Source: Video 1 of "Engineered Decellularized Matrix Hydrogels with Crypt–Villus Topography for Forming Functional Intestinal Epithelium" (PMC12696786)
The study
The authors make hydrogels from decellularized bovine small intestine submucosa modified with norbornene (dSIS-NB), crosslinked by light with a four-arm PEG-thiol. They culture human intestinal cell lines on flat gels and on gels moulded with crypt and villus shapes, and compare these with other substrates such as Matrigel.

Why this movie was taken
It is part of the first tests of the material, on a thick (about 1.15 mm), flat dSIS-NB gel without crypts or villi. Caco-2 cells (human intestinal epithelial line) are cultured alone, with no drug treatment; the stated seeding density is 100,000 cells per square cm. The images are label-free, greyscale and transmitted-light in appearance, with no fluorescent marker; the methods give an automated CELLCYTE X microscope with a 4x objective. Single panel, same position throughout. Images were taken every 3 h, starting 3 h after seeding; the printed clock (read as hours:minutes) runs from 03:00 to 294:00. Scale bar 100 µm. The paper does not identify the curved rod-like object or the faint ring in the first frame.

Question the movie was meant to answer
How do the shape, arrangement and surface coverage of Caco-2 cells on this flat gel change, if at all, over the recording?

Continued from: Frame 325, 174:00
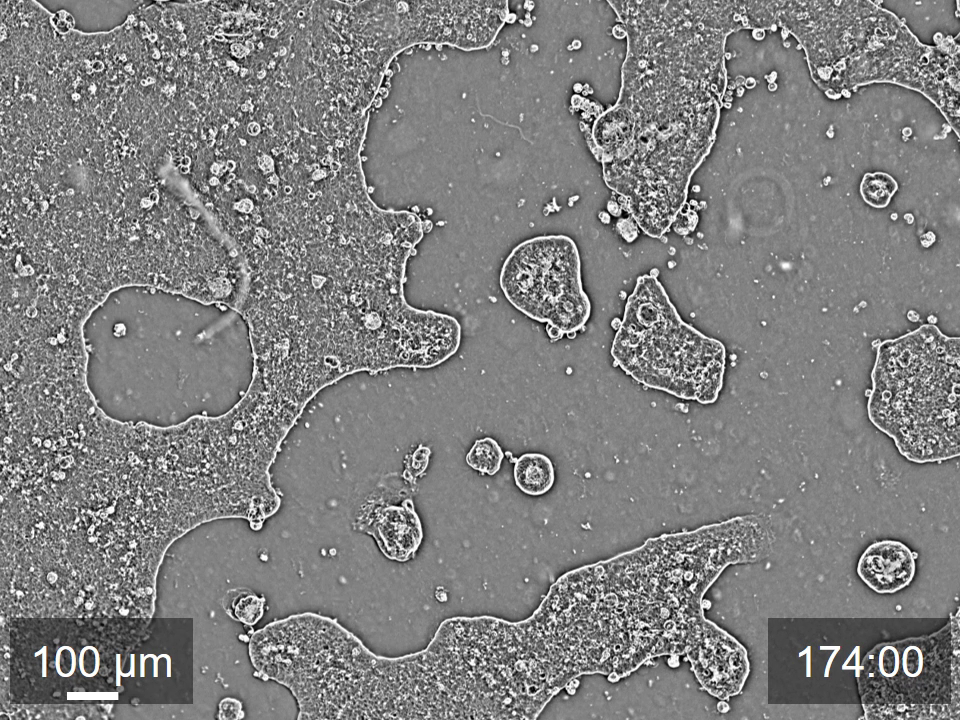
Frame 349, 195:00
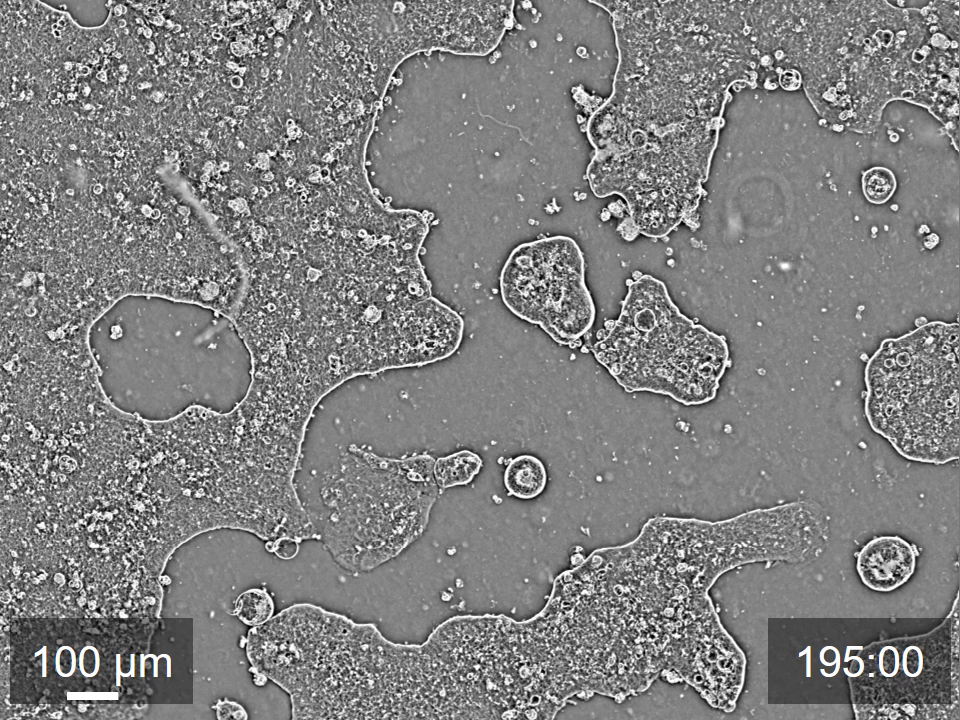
The isolated Caco-2 cluster switches from cohesive ball to spreading sheet, resembling the wetting of other cell aggregates once adhesion beats cortical and junctional tension. Its fringe broadens by 177 h, and its body flattens as it merges with the small cluster beside it by 180-183 h. After nine hours without images, the cells form a thin patch at 192 h that touches the neighbouring compact cluster, now drawn out toward it, and apparently reaches the main sheet by 195 h. This organised, persistent spread makes leakage unlikely as the main cause. It began before the redistribution at 171-174 h, so that flow cannot have started it; delayed integrin engagement or matrix deposition are guesses. The next round cluster stays compact, so the switch is local.

Diffuse, probably lamellipodial fronts now matter more: the lowest island's right arm advances about 100 µm, and a similar margin appears on the upper island's right-hand neighbour. Cells also fill the bay between those two and the notch above the main sheet's right-hand arm, while its tip holds. The central island nearly meets its neighbour, and the enclosed hole loses about another fifth of its area.

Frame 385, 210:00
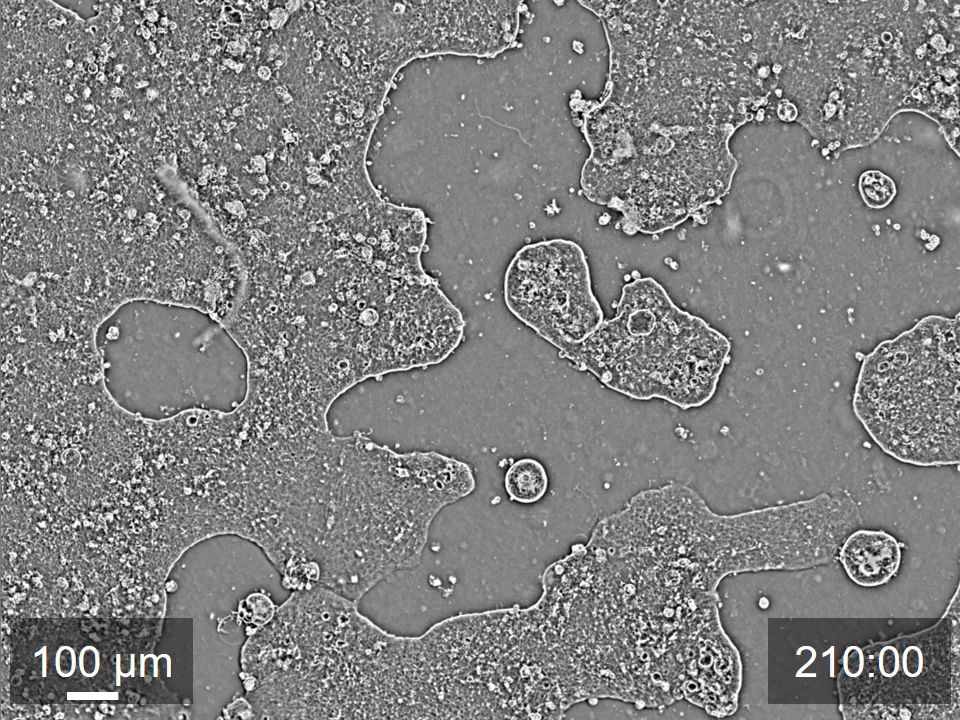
The patch that spread from a lone Caco-2 cluster now acts as a bridge. Its cells fill the remaining gap to the main sheet by about 201 h, the compact cluster at its far end becomes the patch's tip, and by 210 h its lower margin meets the lowest island. The two largest bodies are thus joined, cutting off a bare bay on the left. The advancing cells are thin and finely textured, as expected of flattened, migrating epithelium, so spreading now sets up fusion.

The lowest island's right arm advances as a diffuse front until it reaches the round cluster by 210 h, and its shoulder fans out too. The cluster stays round, so contact has not yet overcome its cohesion.

The central island docks broadly with its neighbour by about 204 h, but their outlines remain distinct at 210 h: junctions probably form before tension at the old edges dissolves. The enclosed hole shrinks slowly, and the main sheet's taut right-hand tip still holds.

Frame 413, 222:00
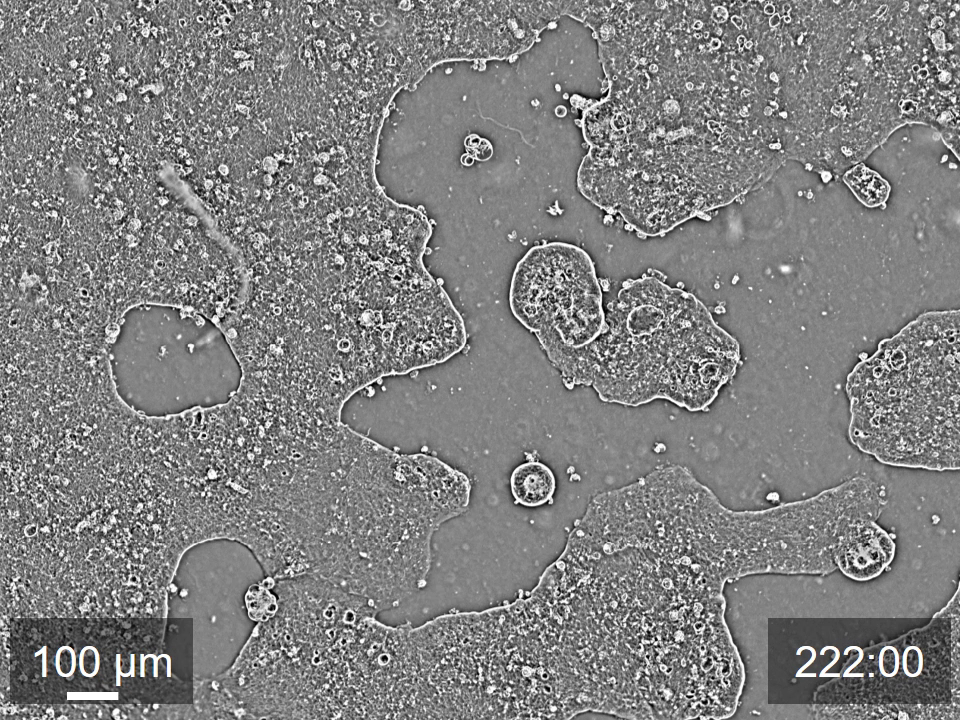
The Caco-2 sheet now links with the upper island as well: cells close the channel between them at the top of the field by 222 h, so most of the large bodies form one continuous epithelium. A thin, diffuse front steadily fills the notch between the upper island and its right-hand neighbour, then reaches the isolated oval cluster, which turns angular by 222 h. New junctions or traction probably stretch it.

At the lowest island's right arm, spreading cells surround the near side of the round cluster, whose outline there fades while its free side stays taut. The central pair still resists mixing: the left island rounds up while its neighbour's thin margin extends around, perhaps beneath, its lower side.

Between 219 and 222 h loose bodies redistribute abruptly again, about 48 h after the previous episode, and a loose cluster of round cells lands on bare gel in the upper gap. The paper's Matrigel culture shows sudden changes in loose bodies in the same two intervals, so plate-wide handling such as a medium change is likely. The enclosed hole loses about a fifth of its area; the main sheet's right-hand tip still holds.

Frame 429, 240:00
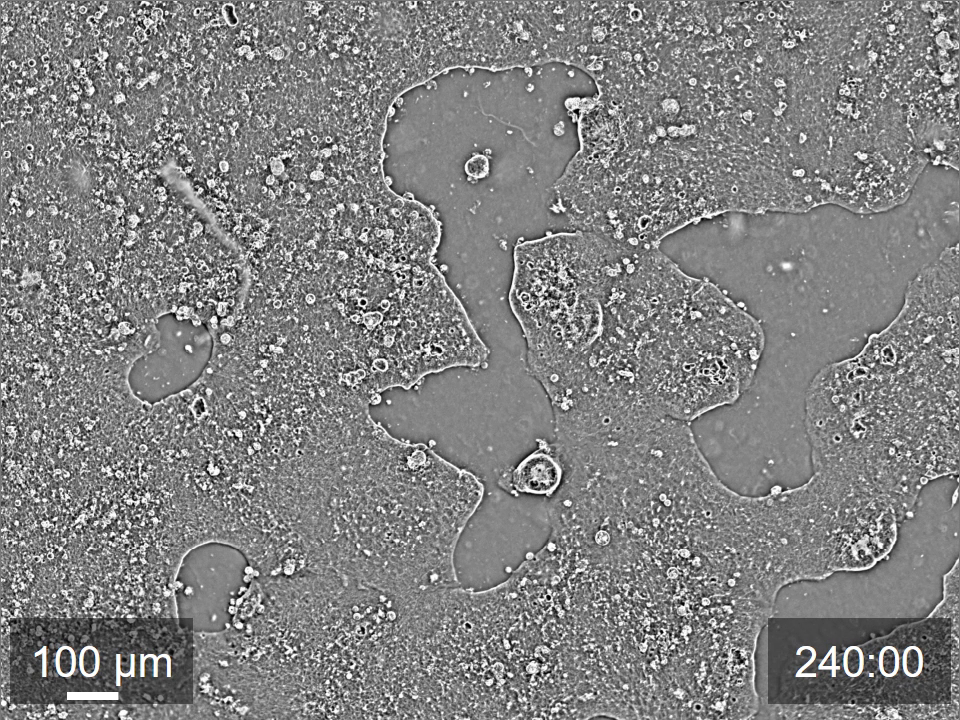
The Caco-2 cells turn separate fronts into one nearly confluent epithelium, and coverage rises about twice as fast as before, roughly 0.6% of the field per hour. Within the central pair, cells fill the cleft by 228 h and part of the dividing outline fades, although an arc of it persists at 240 h around the denser former left island. Junctions may therefore be maturing while the old edge is still raised. Between 228 and 237 h, without images, thin, probably lamellipodial fronts bring the merged island into contact with both the upper island and the lowest one, splitting the bare gap in two. The right-edge island joins the lowest island's arm by about 228 h.

Compact clusters yield once surrounded: the oval one blends into the upper sheet, and the one on the arm flattens and largely loses its outline. The lone sphere gains a tapered corner where the sheet reaches it, suggesting traction. The loose cluster that landed in the upper gap tightens into a smooth ball by 237 h, so at least some displaced cells probably remain alive and cohesive.

The enclosed hole loses about 70% of its area, and its upper left rim pushes in as a lobe, which favours local crawling over a ring. The main sheet's right-hand tip, long stationary, advances about 40 µm. The medium change suspected before 222 h might have stimulated migration, but timing alone cannot show that.

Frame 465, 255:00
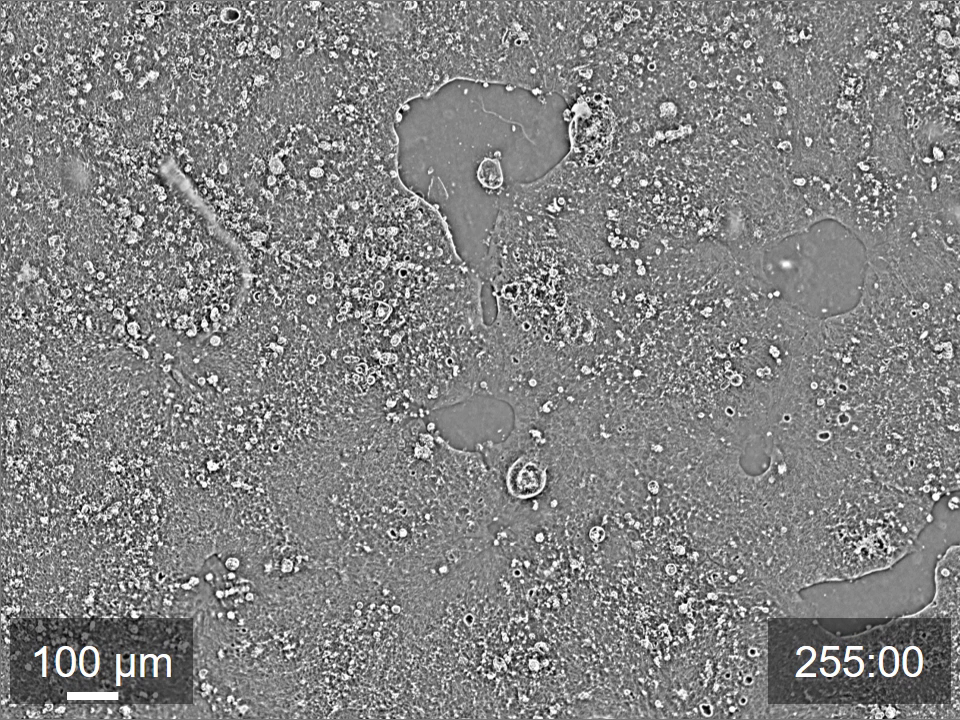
The Caco-2 sheet is sealing its remaining gaps, with cells thinning and migrating inward while bridges split large bays into smaller holes. The main sheet's right-hand tip meets the central island by 249 h. The right-hand gap divides by about 252 h, after which its upper part shrinks to a smooth, round hole. Some of that gap's margins advance nearly 200 µm in 15 h, mostly as faint, probably lamellipodial fronts. The sharply outlined left rim of the upper gap moves more slowly.

The long-lived hole beside the rod becomes bean-shaped by 243 h as its upper left rim advances, is a remnant of a few tens of micrometres at 249 h and is gone by 252 h; the lower-left bay closes by about 255 h. A contracting actomyosin ring may help round and close small holes, but the inward lobe and thin margins fit crawling better here. Most of the field is now one epithelium.

Cohesion persists locally: the large sphere, now surrounded, regains a rounder outline, so its tapered corner was temporary, and the cluster in the upper gap stays compact. Coverage therefore approaches completion without uniform flattening.

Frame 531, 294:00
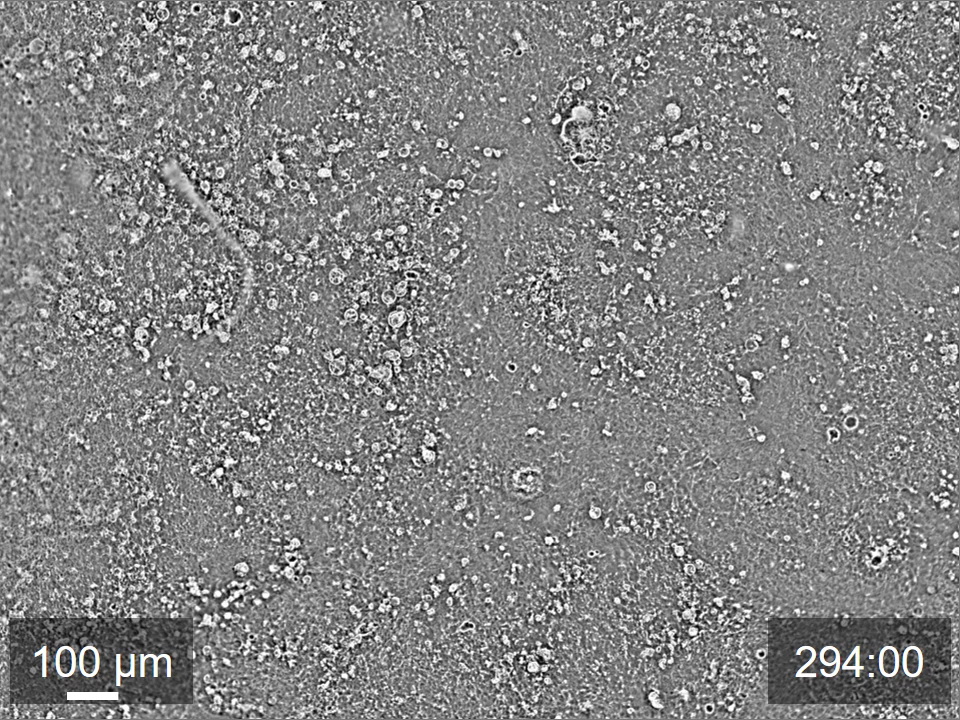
The Caco-2 cells complete a continuous epithelium across the visible field, then largely hold it. The small holes go first, nearly all within 9 h, and the lower-right bay shrinks to a sliver by 267 h. The large upper gap shrinks to a small remnant by 273 h and is closed by 282 h, after nine hours without images. That gap fills mainly from below, where a thin front sweeps past the compact cluster by 258 h, while its sharply outlined left rim moves only about 40 µm between 252 and 267 h. Such asymmetry favours lamellipodial crawling over an evenly contracting actomyosin ring.

Closure also overcomes cohesion: the cluster that had landed in the gap spreads along the front and loses its outline by about 273 h, and the large sphere flattens to a faint ring by 264 h, so its regained roundness was only a delay. The cluster at the gap's right rim stays raised.

From 282 h coverage is stable, yet rounded bodies persist and some beside the rod look larger, perhaps swollen extruded cells or small fluid-filled cysts. Confluence shows that the gel supports a sheet; enterocyte polarity and barrier function remain untested here.

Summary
Caco-2 epithelium forms here through competition between cohesion, which compacts cells behind smooth rims, and adhesion, which spreads them over the gel. At 3 h most cells are rounded singles, with a few flat groups. By 33 h they gather into islands, and by 90 h fusion has built a large sheet around a bare hole while many clusters stay compact. From about 105 to 138 h coverage stays near 46–48% of the field. It then rises by about 0.3% per hour, first by filling concave margins; from about 162 h some margins become thin, diffuse, probably lamellipodial fronts. One compact cluster spreads and, by 210 h, bridges the two largest bodies. From about 222 h coverage rises roughly twice as fast: the enclosed hole is gone by 252 h and the last large gap by 282 h, and the sheet persists to 294 h. Six nine-hour stretches (48–57, 93–102, 138–147, 183–192, 228–237 and 273–282 h) have no images, so events within them were not seen. Division probably supplies cells, while rounded bodies on the sheet suggest extrusion or death. E-cadherin, actomyosin and integrin roles are inferred from other epithelia.

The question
The movie answers this clearly for arrangement and coverage in this field, and partly for cell shape. Caco-2 cells go from scattered, mostly round singles (03:00) to smooth-edged islands and a branched sheet (90:00), pause (about 105:00–138:00), regain ground with some clusters still compact (153:00), join through thin spreading fronts (210:00), and form a continuous layer (complete by 282:00, held at 294:00). Isolated cells and clusters flatten or merge, although some raised structures remain. Individual outlines within the dense sheet are too indistinct to measure cell shape. In the paper's matching Matrigel recording, Caco-2 cells stay as separate, growing round clusters to 294 h, so sheet formation appears to depend on the substrate; one field of each cannot say which gel property matters. The images cannot show polarity, differentiation or barrier function.

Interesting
1. A long-compact cluster spreads from about 162 to 195 h while a nearby one stays round. This could be a wetting-like transition as adhesion overtakes cohesion, perhaps after matrix deposition. The switch is clear; its cause is a guess. Traction microscopy, laminin and active-integrin staining, and integrin or myosin inhibition would test it.

2. Rounded bodies accumulate on the sheet, then redistribute abruptly at 171–174 and 219–222 h, with a smaller rearrangement at 102–105 h. The Matrigel culture changes in the two later intervals too, so medium changes are likely. The bodies may be dying or extruded cells; in other epithelia crowded live cells are extruded and then die (PMC12571905). Yet one cluster that landed on bare gel at 222 h tightened and later merged with the sheet, so some were probably viable. Feeding logs and caspase, viability and mitotic markers would help.

3. The enclosed hole lasts about 160 h. It is nearly stable from about 111 to 153 h (roughly 90,000 to 85,000 µm²), falls to about 38,000 µm² by 219 h, then loses about 70% of what remains between 222 and 240 h, as its mean rim speed rises from about 0.8 to 3 µm/h. Crowding, fresh medium or a cell-modified gel surface could explain this. The acceleration is clear; the mechanism is uncertain. Tracking cells with a nuclear marker, blocking proliferation, shifting feeding times and imaging live actin would separate these.

